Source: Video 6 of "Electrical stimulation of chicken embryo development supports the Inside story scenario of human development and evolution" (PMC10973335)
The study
The author applies brief electric pulses to the heads of living chicken embryos at about day 3 of development (stages HH 18–20), films the tissue movements, and asks how mechanical forces in the tissue relate to brain size and head flexure. Some embryos are also cut to test for tension in the brain wall.

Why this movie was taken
It is the unstimulated control for an incision experiment. The wall of a brain vesicle is cut with a straight scalpel and no electric pulse is given. The embryo (ISABROWN strain) is out of the egg, in PBS under a heating stage. Grey-scale time-lapse; no stain or fluorescent reporter is mentioned. Left panel: global view; right panel: close-up of the wound region. The word "incision" is printed in the first frame. Magnification 4X, total time 1.5 hours; no clock or scale bar is visible in the first and last frames, and the interval between the 50 frames is not stated. The embryo's exact stage is not given for this movie.

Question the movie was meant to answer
How do the cut and the tissue around it behave over time after an incision in the brain wall, without electric stimulation?

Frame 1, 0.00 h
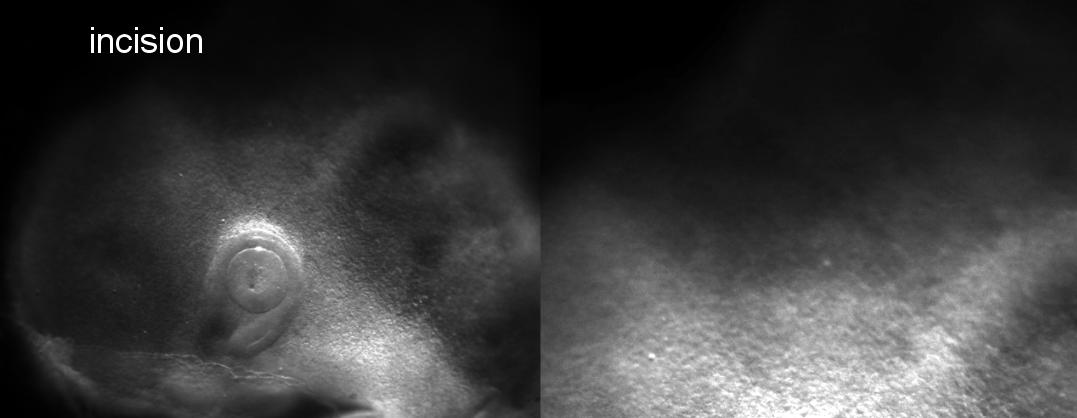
The head of a roughly three-day chick embryo is a chain of fluid-filled brain vesicles, each walled by a thin neuroepithelium and covered by mesenchyme and surface ectoderm. In other work on chick embryos, accumulating cerebrospinal fluid presses outward on the wall and helps expand the brain, and lowering that pressure experimentally makes the brain collapse (PMC4211391). Actomyosin and cell adhesion probably let the wall bear the resulting tension. Cutting the wall tests this balance: stored tension should pull the edges apart and escaping fluid should let the vesicle slacken, whereas active contraction, such as an actomyosin cable at the margin, could later draw the wound shut. Without a pulse, this embryo shows what the tissue does by itself.

Here the eye is a good landmark: a round lens sits in the optic cup, whose rim is still interrupted by the optic fissure. The large rounded vesicle in front of the eye is probably forebrain. The dark patch behind the eye probably marks tissue or lumen near the bend between midbrain and hindbrain, while the midbrain vesicle itself rises dorsally as a dim, blurred dome. The granular, bright tissue around the eye and toward the face is mesenchyme. The head has not grossly collapsed. Although the frame is labelled "incision", I cannot make out an open slit with separated edges; the cut may not yet have been made, may be closed, or may lie out of focus in the blurred dorsal wall. Initial recoil therefore cannot be judged from this frame.

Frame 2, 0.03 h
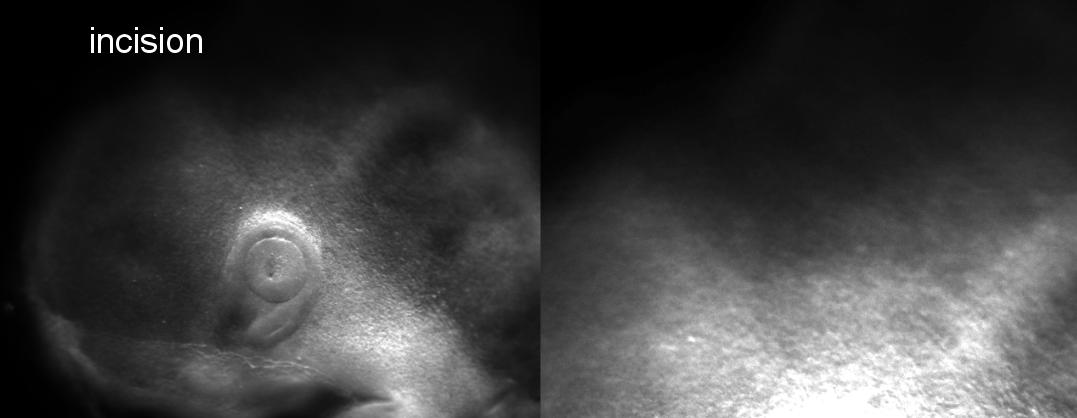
The head shifts largely as one piece over these two minutes or so, with no sign yet that the brain wall is giving way. The lens, face, jaw tissue and dark patch behind the eye all move by nearly the same distance and in the same direction. The lens still sits centred in its cup, and the forward vesicle keeps its rounded outline. Fluid loss from that vesicle should instead flatten its wall or draw it toward the eye, so its lumen has probably not emptied appreciably; the midbrain dome is too blurred to judge. The coherent shift is more likely the loose embryo settling in PBS, being nudged during cutting, or moving with the heartbeat; two frames cannot separate these.

In the close-up, the mesenchyme bordering the dark patch looks brighter and displaced, but this fits the head's movement and a change in lighting or focus rather than contraction. I still see no gaping slit, so neither recoil nor closure can be judged.

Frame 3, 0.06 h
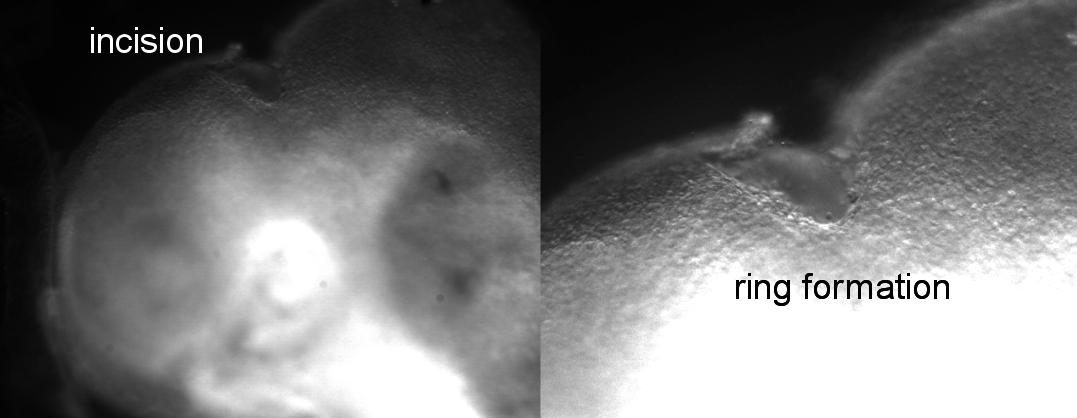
The brain wall now has an open wound, which suggests that the tissue was under tension before it was cut. The hole lies at the dorsal surface, at the groove between the forward vesicle and the larger one behind it, probably the midbrain. A straight scalpel cut would remain a narrow slit in slack tissue, yet here the edges stand apart around a smooth, darker interior, probably the exposed lumen or its deeper wall. A thin, bright margin bounds the eye-facing side, and a scrap of tissue projects from the rim. Part of the groove may be the cleft itself: in the author's companion incision (Video 5), a smooth dorsal outline becomes notched where it is cut.

The author reports that the cleft opens within ten seconds and that tissue then reorganises into an elliptic ring, which is probably what the label "ring formation" means. Elastic recoil could open it that fast; an actomyosin cable might then form along the rim, but the margin's brightness may be only scattering from a cut or folded edge. The vesicles remain rounded, so any fluid loss has not collapsed them.

Head position and focus also changed, so the opening itself was not captured, and my earlier eye-level views could not rule out a cut here.

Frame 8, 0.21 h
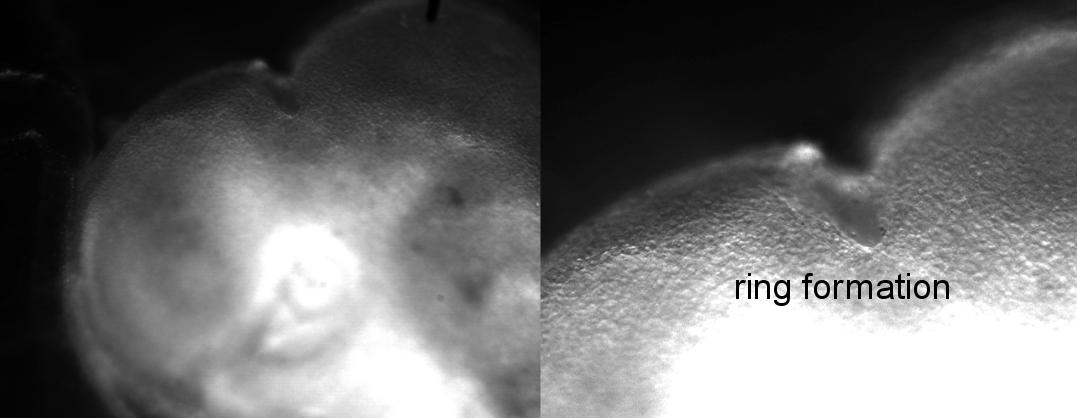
The wound is beginning to draw in without a pulse, although the hole persists. Its dark interior has shrunk from a broad triangle to a narrower wedge, mostly in the first few minutes; after about 0.12 h its shape changes little. The front corner has moved toward the deep tip more than the head's overall shift explains, which suggests some real shortening of the margin. The projecting scrap has become a compact bright knob on the rim, and a pale lip now shows along the dorsal side, next to the groove.

Contraction of cells at the rim, perhaps through actomyosin, could gather the edge this way. Curling of the cut wall or slackening as fluid escapes could do the same, and the head's tilt and refocusing probably exaggerate the narrowing. The fine bright line along the eye-facing edge is fainter, so it gives no evidence that a cable is strengthening. Both vesicles stay rounded, arguing against major collapse.

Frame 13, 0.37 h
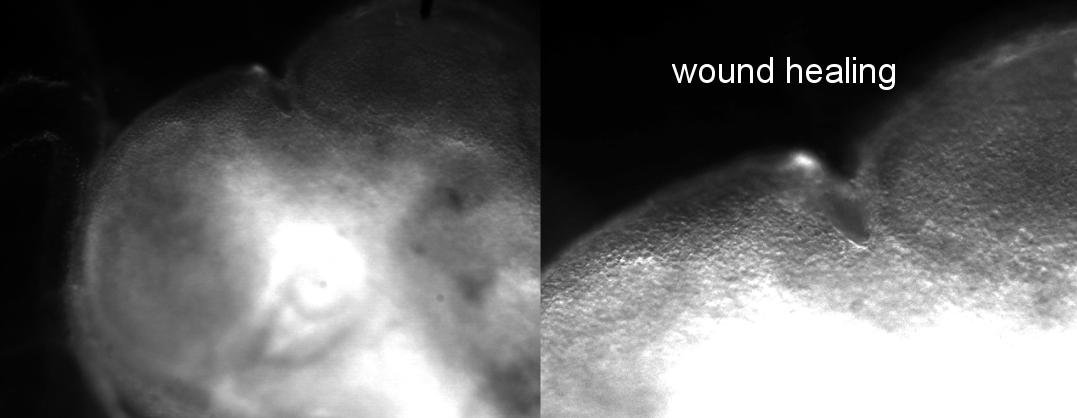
The wound is closing mainly from side to side: its dark interior narrows from a wedge to a slender ellipse, while the distance from the bright knob to the deep tip shortens by only about a tenth. The edge on the hind vesicle's side moves toward the knob, and the floor of the groove narrows to a sharp notch. The hind vesicle's surface well away from the cut also moves toward the forward vesicle, though less than the surface beside it, so the vesicle as a whole is leaning or deforming toward the wound. This is a slow phase, distinct from the earlier opening. The deep tip moves little relative to the forward vesicle, which argues against the edges zipping together from that end.

Contraction around the margin, probably by actomyosin, could draw the sides together and pull on the neighbouring wall. The fine bright line persists at the deep tip, but without a label it cannot be called a cable. Slow relaxation of the cut wall, or bending of the head that presses the two vesicles together at the groove, would also narrow the gap and would more easily explain the movement of distant tissue. A change in focus or tilt may exaggerate it. Both vesicles remain rounded. The author now labels this "wound healing", but the hole is still open and tissue fusion is not shown.

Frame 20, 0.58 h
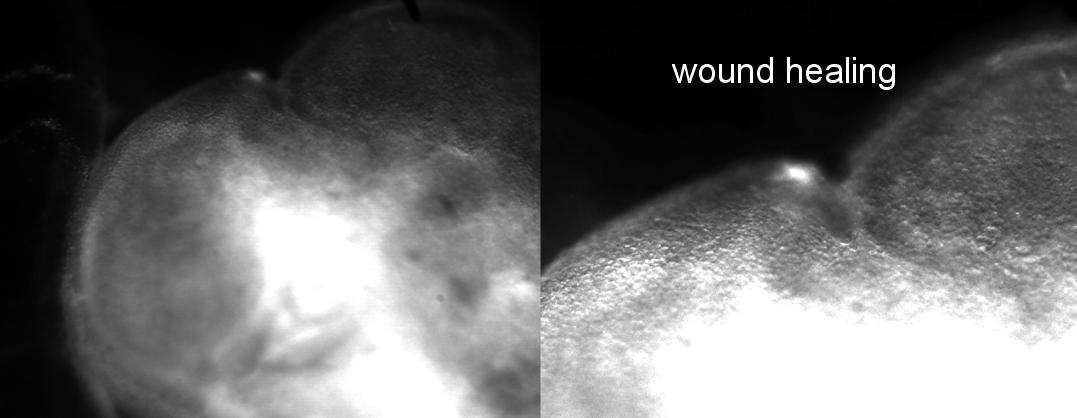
The wound keeps drawing in, and it now mainly shortens. The deep tip and the bright knob come closer by about a sixth, leaving a small oval pit below the notch, whereas earlier the hole mostly narrowed. The pit loses most of this area by about 0.46 h and is nearly steady afterward. The hind vesicle's surface also keeps approaching the forward vesicle until about 0.5 h and then stops, so wall movement and shrinkage of the pit go together here. Tightening around the whole margin, probably by actomyosin, would suit the shortening. However, the fine bright line at the deep tip fades after about 0.49 h, so I see no cable strengthening, and the less distinct pit could partly reflect lost focus.

From about 0.43 h, a crease extends from the groove along the base of the hind vesicle, sharpest around 0.52–0.55 h and finer afterward, and the flank beside the wound darkens with it. The hind vesicle may be folding at its base as it leans on the forward vesicle, helping press the wound's sides together. A changing angle of the surface to the light would also darken the flank. Both vesicles stay rounded, and closure is still incomplete.

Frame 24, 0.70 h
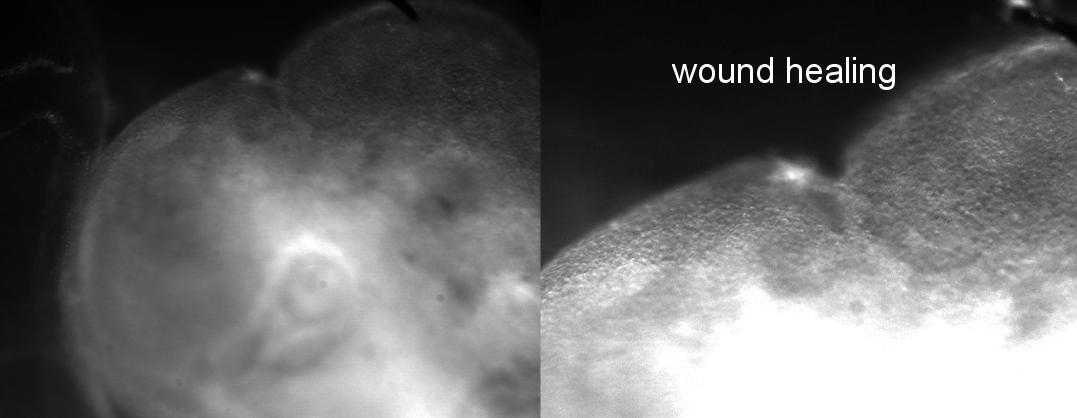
The wound keeps shortening slowly, although the two vesicles have stopped approaching each other. The deep tip comes closer to the bright knob by about another tenth, while the knob and groove keep almost the same spacing and surface marks on the two vesicles hold their distance. The residual pit is now a thin wedge below the notch. Shrinkage without further approach of the walls suggests that something local is acting at the deep end, perhaps contraction of the rim or tissue covering that corner; foreshortening of the pit is still possible. Haze brightens the whole field and lowers contrast, so the pit's paleness does not show that it is filling. The knob, probably gathered cut-edge tissue, persists, and I see no distinct bright cable around the pit.

The lens and the rim of the optic cup become visible again essentially in place as the glare over the eye subsides, so this reveals no roll of the head. The crease at the base of the hind vesicle remains faintly visible, fitting a real fold, and both vesicles stay rounded without reopening the wound.

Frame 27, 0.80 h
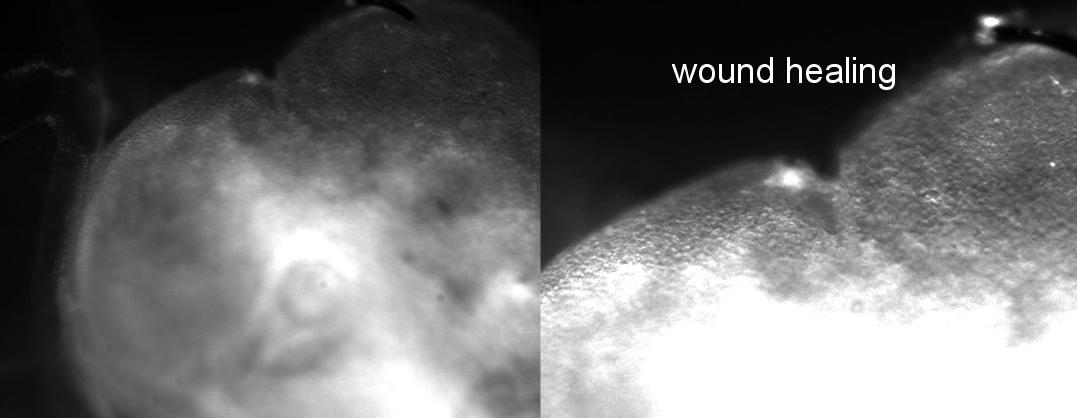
Closure has nearly paused: a small wedge-shaped hole still lies between the bright knob and the groove, and the distance from knob to deep tip shortens only slightly. The vesicles' surfaces do not approach each other. The wedge looks darker and crisper, but the surface texture of both vesicles sharpens at the same time, so clearing haze, rather than reopening, explains the darker hole.

The rim may have reached a balance, with any contraction now opposed by the stiffness of the folded wall and by residual tension in the vesicles. Passive slackening that has run its course would look the same, and I see no bright cable around the pit. Both vesicles stay rounded, so the persistent gap is not accompanied by collapse.

A dark, rod-like object on the crown of the hind vesicle is swinging over toward the wound side. One end stays beside the same pale marks on the vesicle's surface, as it has since shortly after the cut, so the rod probably rests on or sticks to the tissue and its free end is toppling. The wound does not visibly respond.

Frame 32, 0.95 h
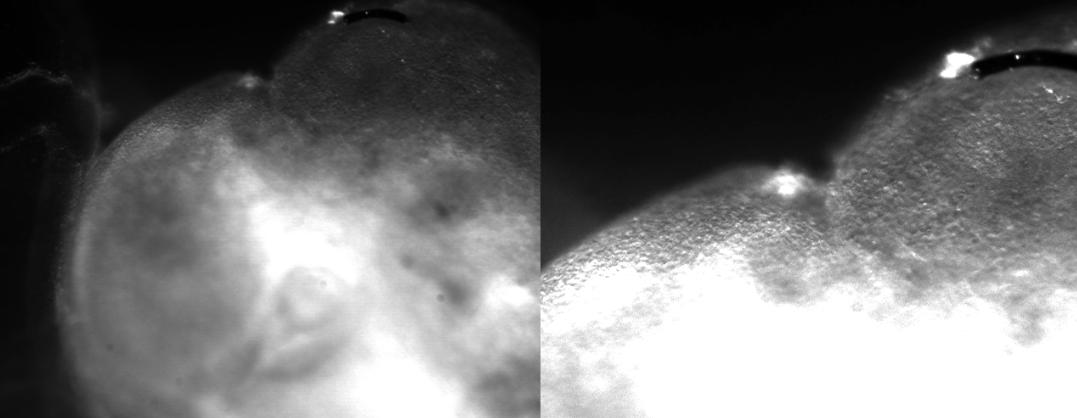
The wound is closing again, now from its deep end toward the knob. The narrow tail of the wedge disappears into granular surface, leaving a shorter, fainter patch beside the knob, and the distance from knob to visible tip shrinks by about a fifth. The knob and the groove draw together only slightly. The whole head drifts, but surface marks on the two vesicles keep their spacing, so the hind vesicle as a whole is not advancing over the gap. Local meeting of the margins, or tissue spreading over the deep corner, is more likely. In Xenopus embryos, wounds first contract through an actomyosin cable and later close by protrusions and zippering (PMC3820245); closure from one end would fit such a late step, but neither cables nor protrusions can be resolved here. The pit's lost contrast may be partly a focus effect, though the neighbouring texture stays readable. Fusion is not shown.

The dark rod's free end, with bright material attached, comes down until the rod lies along the crown of the hind vesicle, while its other end stays with the same surface marks. The vesicle's outline shows no dent or sudden shift toward the wound as this happens, so there is little sign that the rod pushes the wound shut. Both vesicles stay rounded, with no major collapse.

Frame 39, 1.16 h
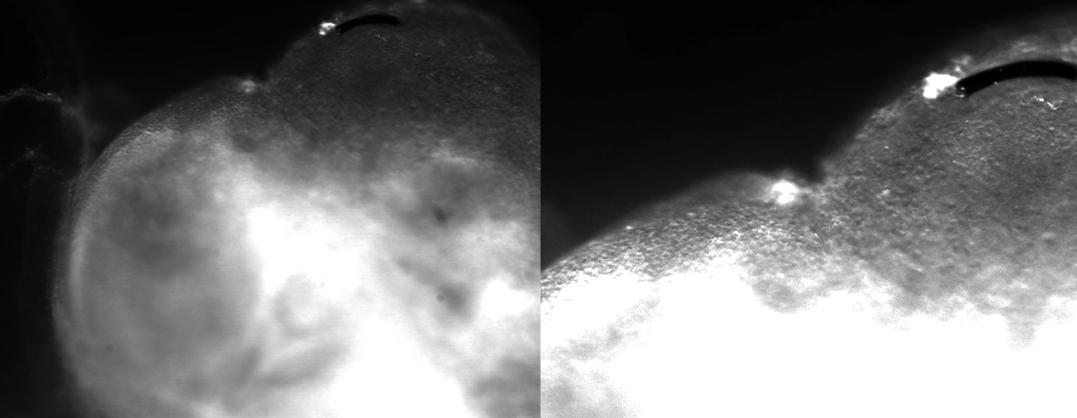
The last of the wound gap is being covered, and the groove draws closer to the knob. Only a small, faint dark patch remains tucked beneath the knob, and granular surface runs almost continuously from one vesicle to the other below it. The groove also becomes shallower, so the cleft is closing in profile as well as in surface view. The margins may have met, but a fold hiding the gap or slight defocus would look similar, so fusion is not shown.

Most of the drift of the hind vesicle's surface marks is shared by the forward vesicle and knob, so it is movement of the whole head. Only a small remainder, a few per cent of the original opening, brings the hind vesicle toward the knob. The dark rod moves somewhat farther, and tissue beyond it comes into view, so the hind vesicle's crown is probably rolling or bending a little as well. Local contraction near the groove, spreading of surface ectoderm or increasing head flexure could drive the final covering. I see no cable-like rim, and both vesicles stay rounded.

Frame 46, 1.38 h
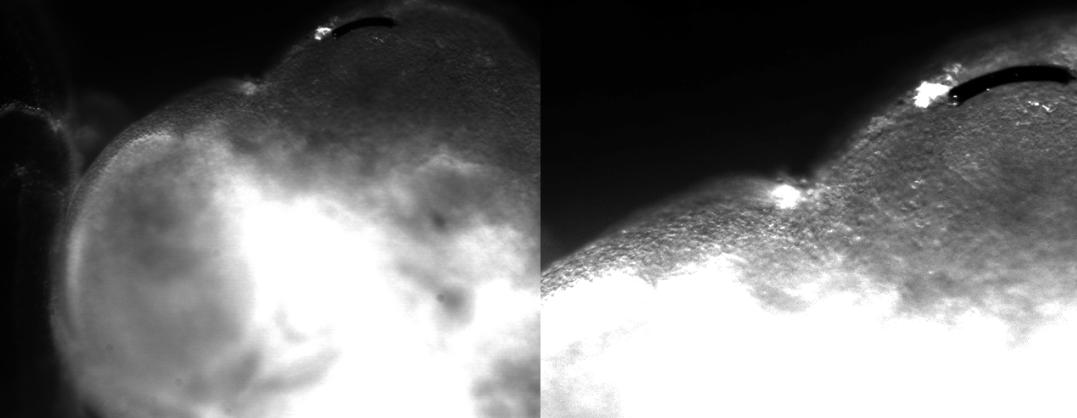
The wound region is now nearly static, with the hind vesicle creeping slowly toward the knob of gathered cut-edge tissue. The head still drifts as a whole, carrying both vesicles and the knob, but marks on the hind vesicle also gain a little on the knob, as do the dark rod and its bright clump. The narrow dark notch beside the knob becomes shallower, the faint patch beneath the knob fades, and granular surface now runs from one vesicle to the other with no distinct hole. No gap reopens as the vesicle moves, which fits margins held in contact. They may have begun to adhere, but a fold could still hide an open seam, so fusion remains unproven.

This slow, one-sided approach favours bending or rolling of the hind vesicle over a tightening ring, and I see no cable-like rim. Residual contraction, increasing flexure or passive settling could each drive it. The lens fades into spreading saturation, so its disappearance is not eye movement. Both vesicles stay rounded.

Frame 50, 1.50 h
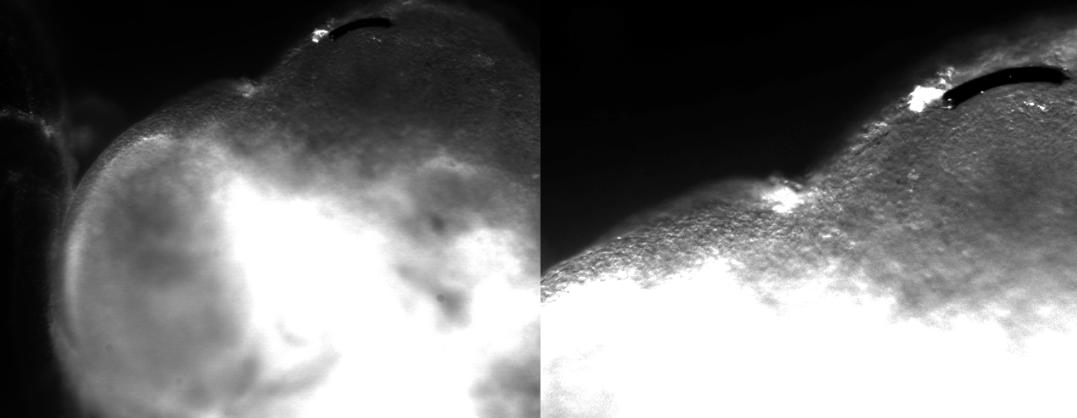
The closed-over wound is now almost at rest: the hind vesicle's surface creeps only a trace further toward the knob of gathered cut-edge tissue, carrying the dark rod and its clump with it. No hole reopens, and granular surface still runs across the groove. The margins therefore stay together against whatever tension and fluid pressure remain, although adhesion beneath the fold cannot be seen. The knob loses its compact outline and looks more ragged; its cells may be loosening or spreading, but fine texture changes from frame to frame, so focus could explain this.

Over the whole movie, the unstimulated tissue opens at the cut and narrows mostly in the first 40 minutes or so, while the hind vesicle leans toward the forward one. That approach then stops for about half an hour, during which the pit shortens from its deep end; finally the hind vesicle creeps forward a little more over the closed-over remainder. Rim contraction together with bending of the wall is my best guess for the early phase, and local covering for the later one, with passive relaxation still possible. Without an actomyosin label, the force source stays open, and the rounded vesicles show only that gross collapse was avoided.

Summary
The three-day chick brain is a chain of fluid-filled vesicles whose thin neuroepithelial walls, covered by mesenchyme and surface ectoderm, balance lumen pressure against wall tension. At 0.00 h no open cut can be made out. By 0.06 h a gaping hole lies dorsally, at the groove between the forward vesicle, probably forebrain, and the one behind it, probably the midbrain. The wall was probably under tension, although the opening itself was not captured and a tool could have spread the edges. The hole narrows to a wedge by 0.21 h and a small remnant by 0.58 h, while cut-edge tissue gathers into a bright knob and the hind vesicle leans toward the wound. Rim contraction, perhaps through actomyosin, with bending of the wall would explain this; passive relaxation or curling could too. From about 0.5 to 0.95 h the two vesicles hold their spacing, and the pit shortens slowly, nearly pausing around 0.70–0.80 h and then disappearing from its deep end. By about 1.16 h only a faint patch remains beneath the knob, and it fades by 1.38 h as the hind vesicle creeps a little closer. By 1.50 h the region is almost at rest, with its notch opened into a shallow angle. Neither vesicle collapses.

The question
The movie answers this partly. Without a pulse, the cut stands open at 0.06 h, labelled "ring formation", then draws in, fastest during roughly the first 40 minutes (the label "wound healing" runs from about 0.31 to 0.89 h). A small gap remains at 0.95 h, is almost covered by 1.16 h, and does not reopen through 1.50 h. The surrounding tissue responds too: edge tissue gathers, the hind vesicle approaches the forward one early and again late, and the groove becomes steadily shallower. The author reports opening within ten seconds and healing through a constricting ring. Here initial recoil is missed, refocusing and saturation blur distances, and a fold may hide an open seam, so fusion and an actomyosin ring are not shown. In the author's stimulated incision (Video 5), by contrast, the cleft is still open at the end of that shorter movie; one embryo of each, cut and viewed differently, cannot establish the effect of the pulse.

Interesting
First, closure and movement of the hind vesicle are only partly coupled. The hind vesicle advances most between about 0.2 and 0.5 h, as the hole narrows. It then stops relative to the forward vesicle for about half an hour while the pit still shortens, and resumes slightly at the end. This could mean that contraction or flexure moves the walls first and local covering finishes the job. In Xenopus embryos, cable contraction gives way to protrusive zippering (PMC3820245), but I cannot see either here. I am moderately sure of the sequence, not of the forces. Imaging labelled myosin and membranes, with and without a myosin inhibitor, would test it.

Second, the groove at the wound narrows early but grows shallower almost throughout, losing most of its depth by 1.50 h. Because a cut alone notched a smooth outline in Video 5, much of this groove may be the wound's own cleft, and its loss may be closure seen in profile. Loss of pressure in the hind vesicle, or bending and turning of the head, could also flatten it. I am unsure. Tracking lumen volume in three dimensions, with intact controls and a dye-filled lumen, would separate these.

Third, the cut edge gathers into a lasting knob that looks ragged by the end. It could be curled neuroepithelium, extruded cells or clotted debris. The knob is clear, but its identity is a guess. Sections stained for neuroepithelial, ectodermal and cell-death markers would identify it and show whether the margins fused.

